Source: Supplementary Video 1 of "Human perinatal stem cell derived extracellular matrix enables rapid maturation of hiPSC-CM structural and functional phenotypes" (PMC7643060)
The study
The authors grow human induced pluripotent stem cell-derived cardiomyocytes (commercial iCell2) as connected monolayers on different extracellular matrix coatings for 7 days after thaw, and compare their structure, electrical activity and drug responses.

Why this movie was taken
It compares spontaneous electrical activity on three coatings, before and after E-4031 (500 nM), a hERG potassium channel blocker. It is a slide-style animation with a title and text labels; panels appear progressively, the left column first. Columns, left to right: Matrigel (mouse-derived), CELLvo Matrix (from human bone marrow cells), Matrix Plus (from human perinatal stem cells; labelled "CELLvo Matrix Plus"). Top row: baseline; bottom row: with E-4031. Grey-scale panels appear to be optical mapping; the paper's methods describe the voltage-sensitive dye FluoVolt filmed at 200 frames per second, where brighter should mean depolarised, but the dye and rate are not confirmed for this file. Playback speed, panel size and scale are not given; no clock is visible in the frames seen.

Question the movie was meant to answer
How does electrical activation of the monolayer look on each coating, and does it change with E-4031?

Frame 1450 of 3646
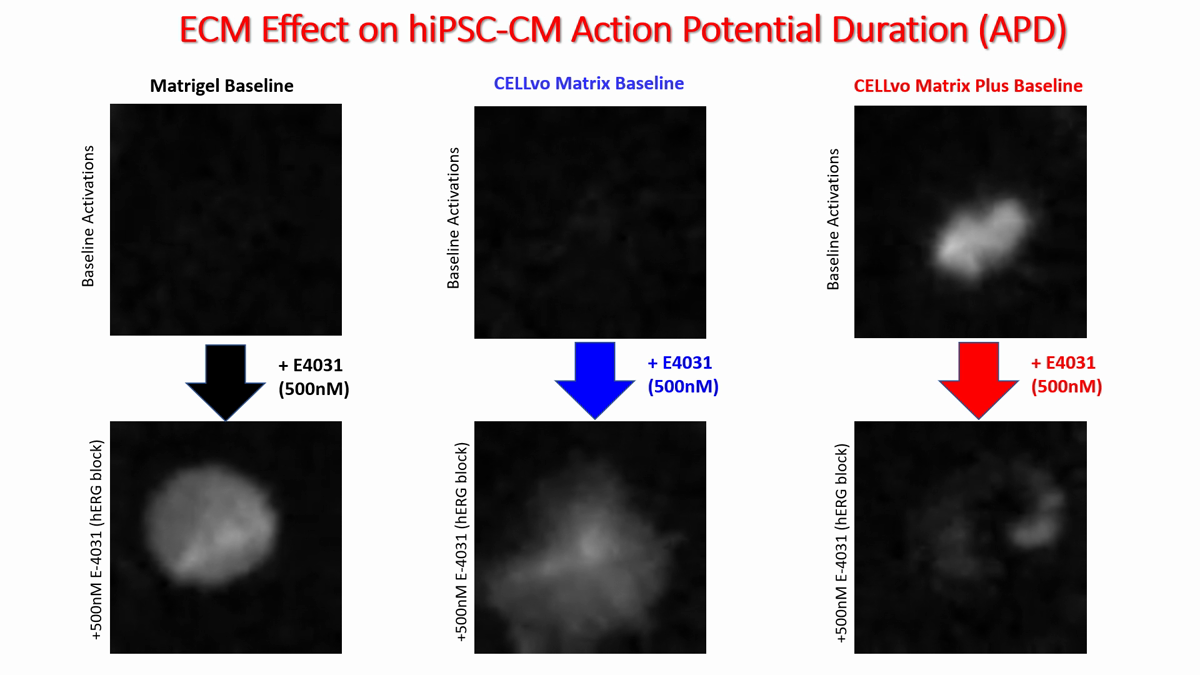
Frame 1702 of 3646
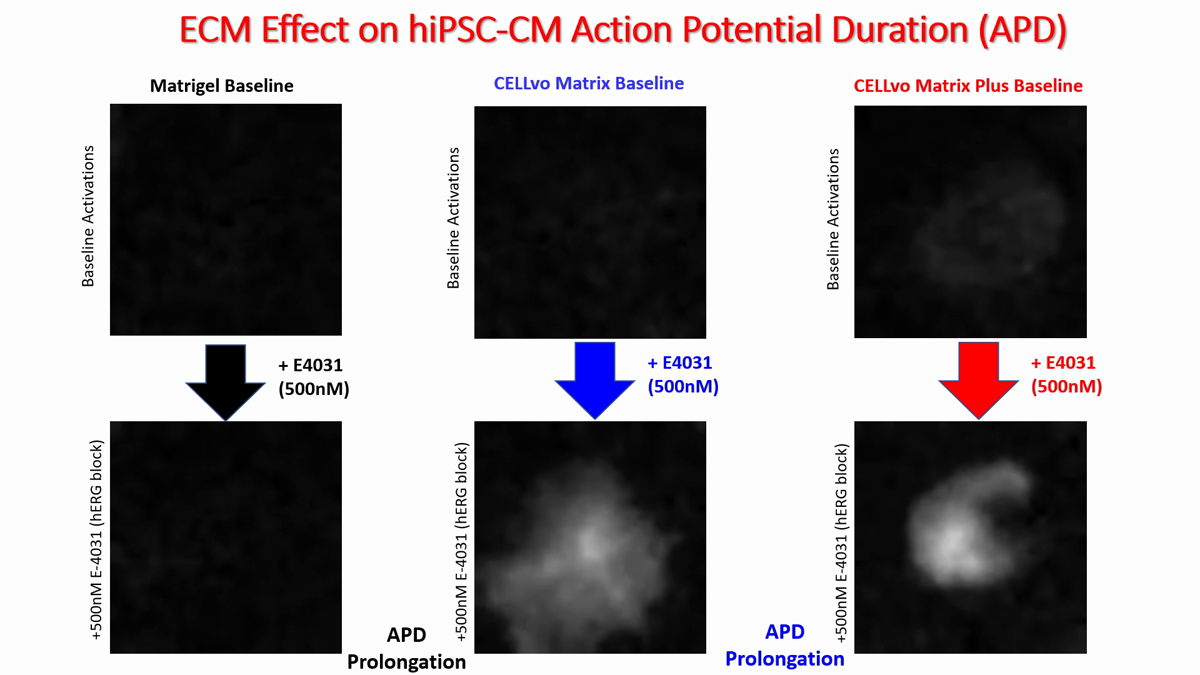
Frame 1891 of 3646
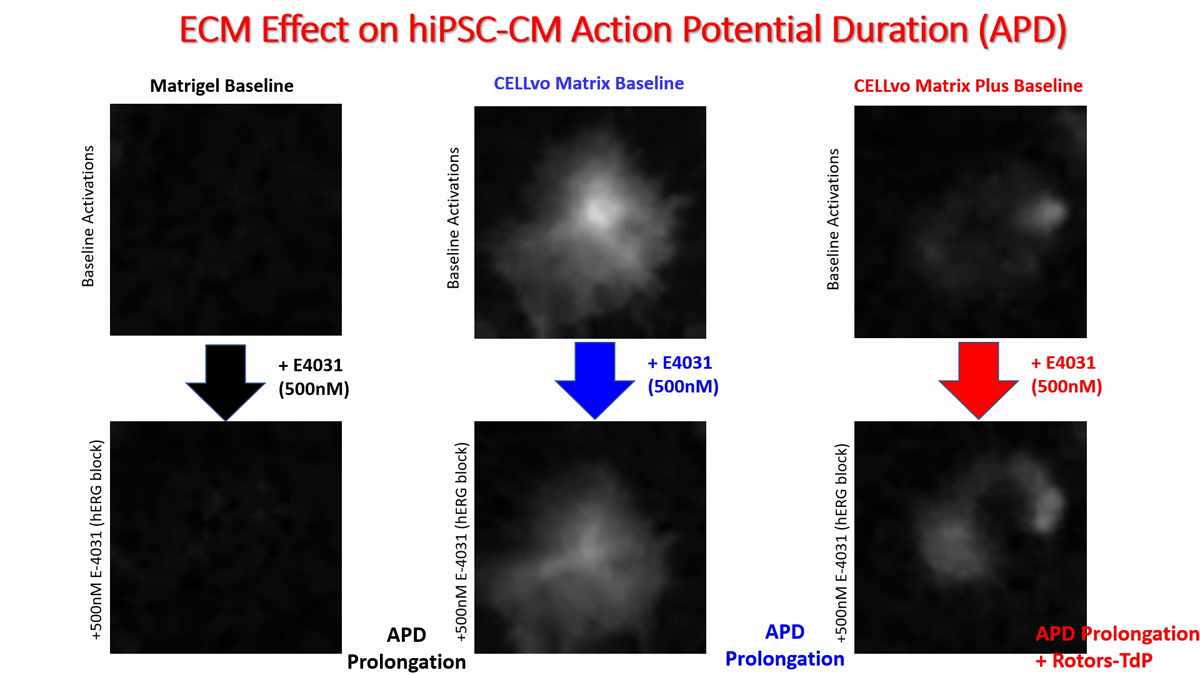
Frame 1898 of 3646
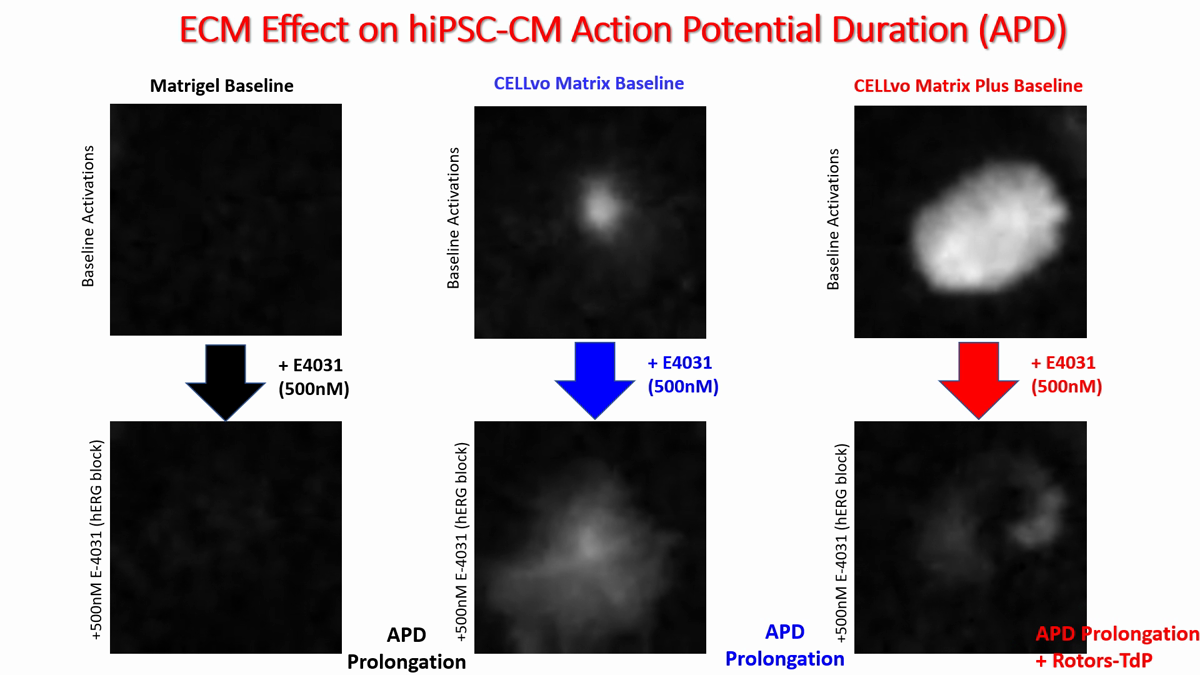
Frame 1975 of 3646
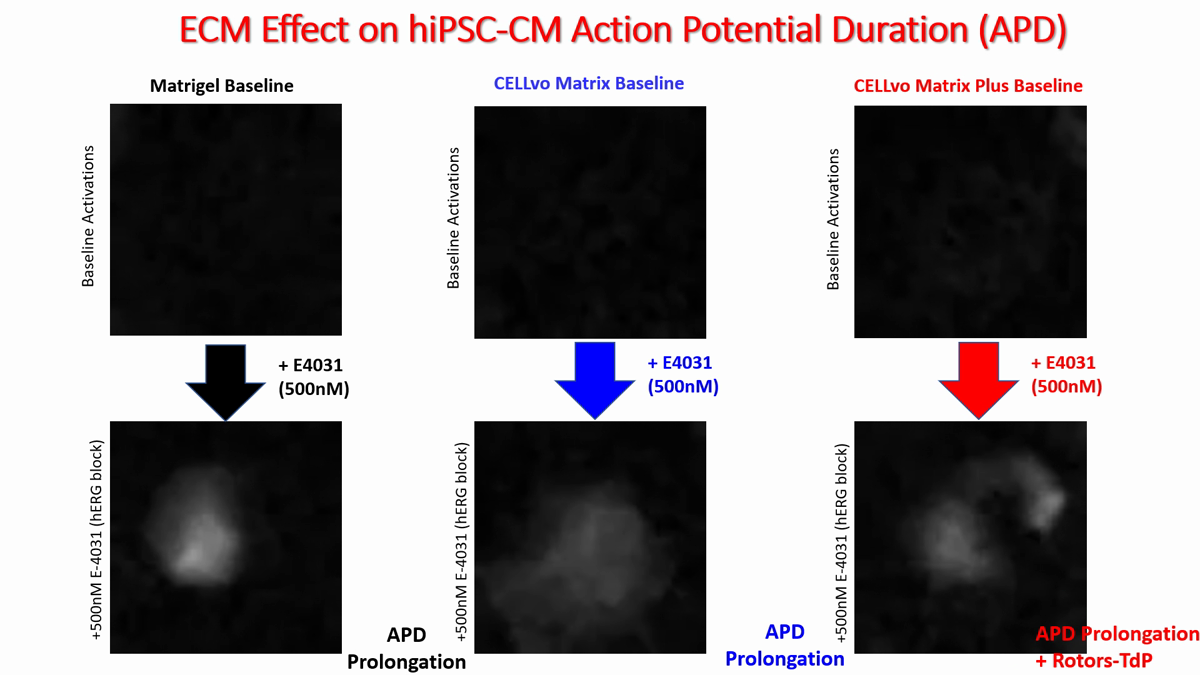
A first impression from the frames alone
Treated action potentials in the rotor are short enough to fit a cycle that treated beats on the other coatings would not fit. In the notes, patch cells stay depolarised about 38 frames per turn, whereas treated whole-sheet beats last about 84 frames on Matrigel and 99-109 on CELLvo. Depolarisations that long could not fit a 56-frame circuit. Either fast rotation shortens the Matrix Plus action potential (rate-dependent shortening is well known), or these cells depend less on IKr or keep more alternative repolarising current. The roughly 18-frame difference between cycle and depolarised time suggests a partly excitable gap. Prolongation is therefore probably underestimated here, and re-entry may require the cells to shorten as well as prolong. No slow treated beat is seen on this matrix, so the two explanations cannot be separated.

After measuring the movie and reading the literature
A rotating wave shortens drug-prolonged heart-cell pulses
In one drug-treated heart-cell sheet caught in a rotating wave, each pulse is less than half as long as slow treated beats on two other coatings, and the paper's own figure shows that the same coating can give a beat held up for almost two seconds before such a wave starts.

The tests that would decide the cause, matched pacing of treated sheets and the first slow beat after ending the rotor, cannot be run on these files. What follows is a duration measured in one rotor, with an inferred cause.

The short duration is real. Over 9 turns in the treated Matrix Plus sheet, the broad patch stays above 20% of its range for 40.5 of 56.1 frames, and all 11,869 pixel-turns are shorter than the cycle. Slow treated beats last 82 and 194 frames on Matrigel (2 beats) and 99-113 on CELLvo (3 beats), one sheet each. A common time scale is likely, because 5 of 5 long-running panels loop at 602 frames. That loop also produces false short beats, which I removed.

A cell in a re-entrant circuit must be re-excited once per turn, so a duration below the cycle is expected. The useful question was whether cells on this coating are intrinsically shorter under hERG block. The paper largely answers it. Figure 2A (1 trace) shows a treated Matrix Plus beat with a plateau of almost two seconds from which the rotor emerges, and APD80 rises by 1,227.5 ms in 6 sheets. Two Matrix Plus wells in Video 2, under ibutilide and sotalol, also show long plateaus. Fast re-excitation therefore explains the short beats better than weak IKr dependence, in line with known rate-dependent shortening. The known drug-free shortening is smaller, however, and mean APD80 is lower than on CELLvo, so a modest coating effect is possible. Nor is re-entry confined to this coating: 1 of 6 Matrigel sheets also developed it.

The claimed 18-frame excitable gap is not established. It shrinks from 33 to 7.5 frames as the threshold drops. Patch cells spend 14 frames per turn below 15%, against 56 between treated CELLvo beats and 84-119 between baseline beats. Against a complete absence of gap, each turn returns to within about 3% of the pixel's lowest value, and outside the patch the minimum comes about 14 frames before the upstroke. Black is relative, so the true recovered level is unknown.

The first reader's point that prolongation is underestimated may hold for durations read from this rotor, but not clearly for the paper's averages, since the mean of about 1.6 s exceeds the rotor cycle.

I score this low. It is expected rate-limited shortening, and the contrast is already plotted in the source figure. What is added is one number from one sheet.

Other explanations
1. Matrix Plus cells depend less on IKr or have more alternative current, and this is the main cause: 0.10. For: an earlier study found mature iCell monolayers less sensitive to E-4031; mean treated APD80 is below CELLvo. Against: treated slow beats on this coating are still very long in Fig. 2A (1 trace) and Fig. 2B (n = 6), and longer on average than on Matrigel. A modest contribution is not excluded; no ion current was measured on treated sheets.
2. Incomplete recovery: the next turn interrupts repolarisation and the relative display hides it. This is a form of the best explanation, likely in part, 0.4. For: short time at low level, late minimum; rotor minima of 50-80 units in Fig. 2A against about 5-20 before the beat. Against: every turn returns to nearly the same low value; the figure averages out-of-phase regions, which alone raises minima.
3. Different time scaling between panels: 0.06. For: some beat intervals match Fig. 2A only with different factors. Against: 5 of 5 loops equal, baseline widths equal.
4. Coating-specific fit. The title implies that only this coating's beats fit a rotor. Against: 1 of 6 Matrigel sheets also went to TdP in the paper, so long beats on slow rhythm do not rule out re-entry.

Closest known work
Nearest: PMC7643060 (source, opened). Fig. 2A shows long treated beat then fast rotor on one trace, so the contrast is already plotted. Left as new: only a per-pixel number, about 40 of 56 frames, in one sheet.
PMC5653750 (opened): iCell monolayers, paced APD80 shortens with rate, and maturation alters the E-4031 response. Differs: restitution quoted is drug-free; no rotor in the passages read.
PMC5715012 (opened): IKr block prolongs field potentials, then spiral waves in hiPSC tissue sheets. Differs: motion and field potentials, mixed cells.
PMC13710728 (opened): E-4031 with low K+/Mg2+ in engineered tissue; long APD80, then brief rotors that avoid long-APD regions. Differs: 3D, self-terminating.
PMC9226816 (opened): class III drugs prolong less at tachycardia rates. Differs: computer models.
PMC10948600 (opened): review; long QT, repolarisation gradients, re-entry.

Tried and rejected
Calibrating seconds from Fig. 2A: CELLvo fits about 67 file frames per second, Matrigel about 91 and Matrix Plus baseline about 106, so movie and figure are probably different recordings; movie times stay in frames. Using the short treated beats at 1028, 1563 and 1630 for restitution: loop cuts. Using the Matrigel plateau re-excitation (frame 829, about 70 frames above 30%) as a premature beat: starts from a raised level; it shows little shortening, which is mildly against a pure rate account. Restitution from the remaining treated Matrigel and CELLvo beats: 5 clean beats, too few. Resting level from pixel minima: featureless map. Literature searches returned no measured duration within an E-4031 rotor in hiPSC-CM sheets; this is a limited search.

